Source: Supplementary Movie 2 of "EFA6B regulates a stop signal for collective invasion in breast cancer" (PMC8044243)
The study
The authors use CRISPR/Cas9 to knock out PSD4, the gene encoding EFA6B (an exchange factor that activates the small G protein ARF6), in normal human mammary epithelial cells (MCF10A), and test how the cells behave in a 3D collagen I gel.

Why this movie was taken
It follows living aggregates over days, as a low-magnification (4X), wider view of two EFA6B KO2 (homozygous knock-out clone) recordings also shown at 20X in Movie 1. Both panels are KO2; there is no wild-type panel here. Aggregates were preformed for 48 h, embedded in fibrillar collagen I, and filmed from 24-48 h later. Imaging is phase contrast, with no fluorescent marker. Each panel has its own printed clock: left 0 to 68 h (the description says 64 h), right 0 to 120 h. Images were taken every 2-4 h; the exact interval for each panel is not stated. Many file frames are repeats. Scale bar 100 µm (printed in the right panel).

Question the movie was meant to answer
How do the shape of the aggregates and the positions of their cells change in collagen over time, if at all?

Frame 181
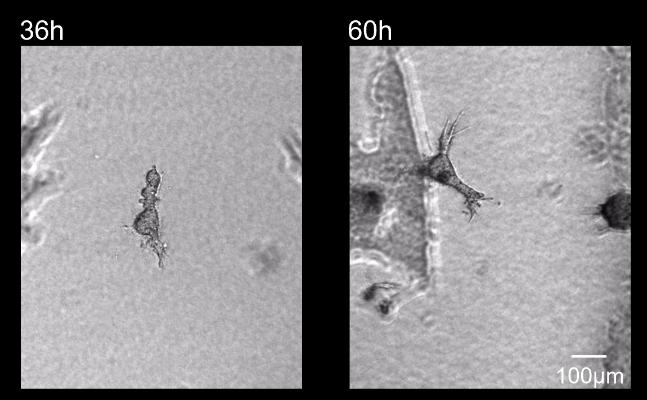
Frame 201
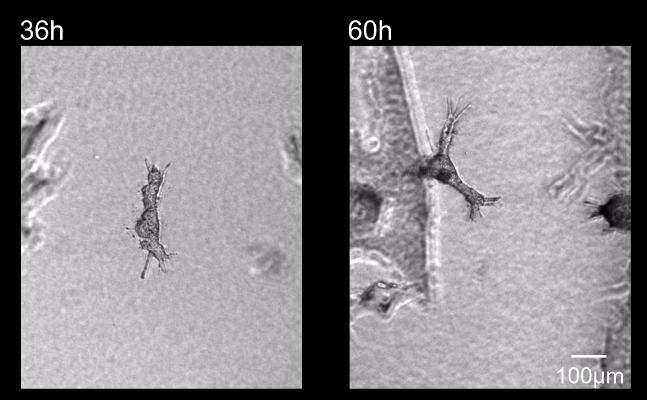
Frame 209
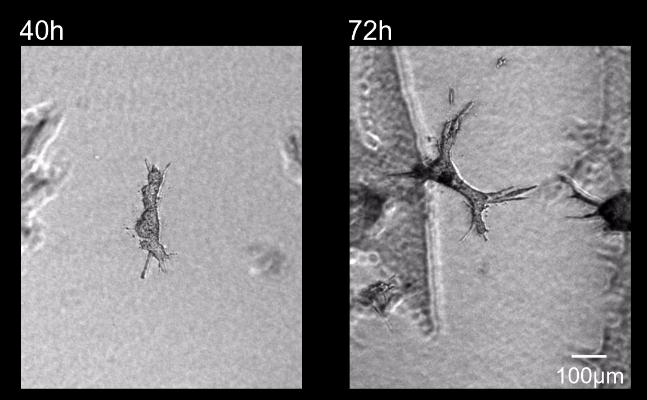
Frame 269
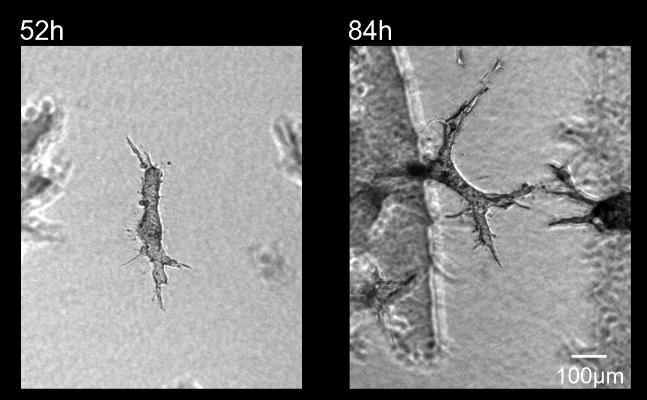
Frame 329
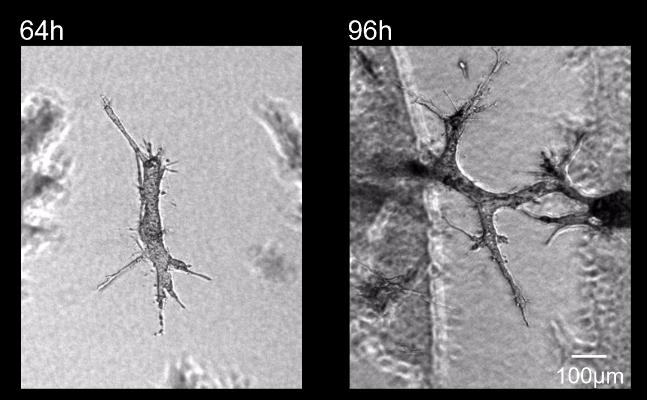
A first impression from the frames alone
Two aggregates grow toward one another and join tip to tip. Seen: at about 56 h the far-side cluster already has a process pointing toward the focal aggregate across a gap of some 200-250 µm; it is lost, but by 72 h sturdy arms face the growing strand. The tips meet, separate, meet again by 88 h and become a broad bridge by 96 h that lasts to 120 h. Inference: reciprocal aim before contact fits guidance through strained collagen or a diffusible cue. Established: traction can align fibres between contractile tissues. Chance is possible because the cluster has arms in other directions too.

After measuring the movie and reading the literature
Two invading breast-cell clumps join in collagen
In one movie, two clumps of breast cells lacking EFA6B grew arms across about a quarter of a millimetre of collagen and joined by a thick bridge, but this single pair cannot show that they sensed each other, and the joining of neighbouring MCF10A structures has been described before.

What is untested comes first. Aim before contact would need many pairs at known spacing, fibre images, z-stacks and wild-type pairs; none exists in these movies. This is one pair of KO2 aggregates.

That pair does become joined. At 56 h a thin process from the far cluster stops 241 µm short of the focal tip, then disappears. By 72 h strong arms face one another 74 µm apart, and by 76 h about 30 µm. The darkest continuous path climbs from 0.8 background SD at 64 h to 6.0 at 88 h and 8.7 at 96 h, while empty gel stays near zero. A second version with different windows and background agrees and shows the bridge lasting to 120 h. The 'separation' at 80-84 h is mainly a change of partner process. A second link flickers at 108-112 h and holds at 116-120 h; a third appears at the end and could be overlap.

Aim is another matter. The clock skips 64 to 72 h, so the decisive growth was not recorded. The frame edge cuts the far cluster, hiding arms that point away. An out-of-focus strand or cell occupies the gap at 48-64 h. Early headings miss by 19 to 34 degrees; only the focal arm's last turn fits, to within 4 degrees, and that counts for guidance.

A local cause is visible. At 56 h the focal strand forks, its tips fragment, and both new arms regrow along the fork's two paths, one beside a leftover fragment. The authors told reviewers that invading cells mostly follow such remnants. Multidirectional invasion along re-used paths, then holding on contact, is enough. The holding is inferred; in KO2, blots show low E-cadherin and raised N-cadherin, so N-cadherin is a candidate. Mechanical guidance remains possible: knock-out cells contract gels more and KO55 aligns collagen radially. The left-panel aggregate joins nothing, but its neighbours lie at other depths, so it is weak evidence.

The source paper reports stray cells rejoining and shows branched networks; in the text passages, figures and supplementary pages I opened there is no followed pair. Joining of neighbouring MCF10A structures in collagen is published, as are bridges between MCF10A acini after PKC activation. What is left as new is one filmed example in EFA6B-knock-out aggregates. Movie 1 cannot test it.

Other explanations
1. Guidance through collagen strained between two contractile clumps (about 25%). For: KO gels contract at least twice as much and KO55 collagen is radially aligned; spheroids orient collagen and steer other cells while physically connected (PMC4773852); the last turn of the east arm; late extra links. Against: no fibre signal, early headings 19-34 degrees off, one pair.
2. Diffusible cue (about 5%): nothing here separates it from 1.
3. The third out-of-focus strand or cell guides or forms part of the bridge (about 20%, may co-exist with the best account). For: it occupies the meeting place at 48-64 h. Against: at 76-96 h in-focus arms close the gap.
4. Overlap at different depths (about 5% for the main bridge, perhaps 40% for the third link). For: single-plane phase contrast. Against for the main bridge: both tips sharp in one plane, thin threads first, then thickening and persistence.
5. Drift or splicing artefact (about 2%): drift <=1.4 px; the clock jumps hide the approach but do not create the contact.

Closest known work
Nearest: PMC3972096 (opened at passages): parental MCF10A in collagen I, time lapse with reflectance, duct-like structures with fibres aligned round protrusions and 'an increased tendency of neighboring cells to join together'. Same line, matrix and outcome; it starts from single cells and has no EFA6B loss.
PMC3944432 (opened at passages): TPA-treated MCF10A acini form cellular bridges and cluster; protrusions go in all directions, not only to neighbours. Same outcome; different trigger and basement-membrane acini.
PMC4773852 (opened at passages): spheroids orient collagen and direct endothelial cells; tested guidance, other cells.
PMC5635002 (opened at passages): collagen bundles between MDA-MB-231 pairs.
PMC9424768 (opened at passages): smooth muscle; cites Guo 2012 and Shi 2014 for long-range force communication among mammary clusters. Shi 2014 (PMC3896145) could not be opened, Guo 2012 not found.
LEFT AS NEW: only one filmed joining of two preformed EFA6B-knock-out aggregates.

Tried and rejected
Automatic tip finding merged both structures from 72-76 h, so tip gaps are by eye. Far-body edge as a sign of mutual pulling was noisy (567-593 px) and affected by arms; no pulling is claimed. The first empty-gel control rose to 0.6-2.0 after 108 h as arms entered it; replaced with a clean control. Least-cost path put its weakest point on the focal strand at 92-96 h, so it shows closure only. My earlier dating of the second link to 96-112 h was by eye; the measure supports 108 h with a loss at 112 h. No angle statistics: one pair, cropped partner.

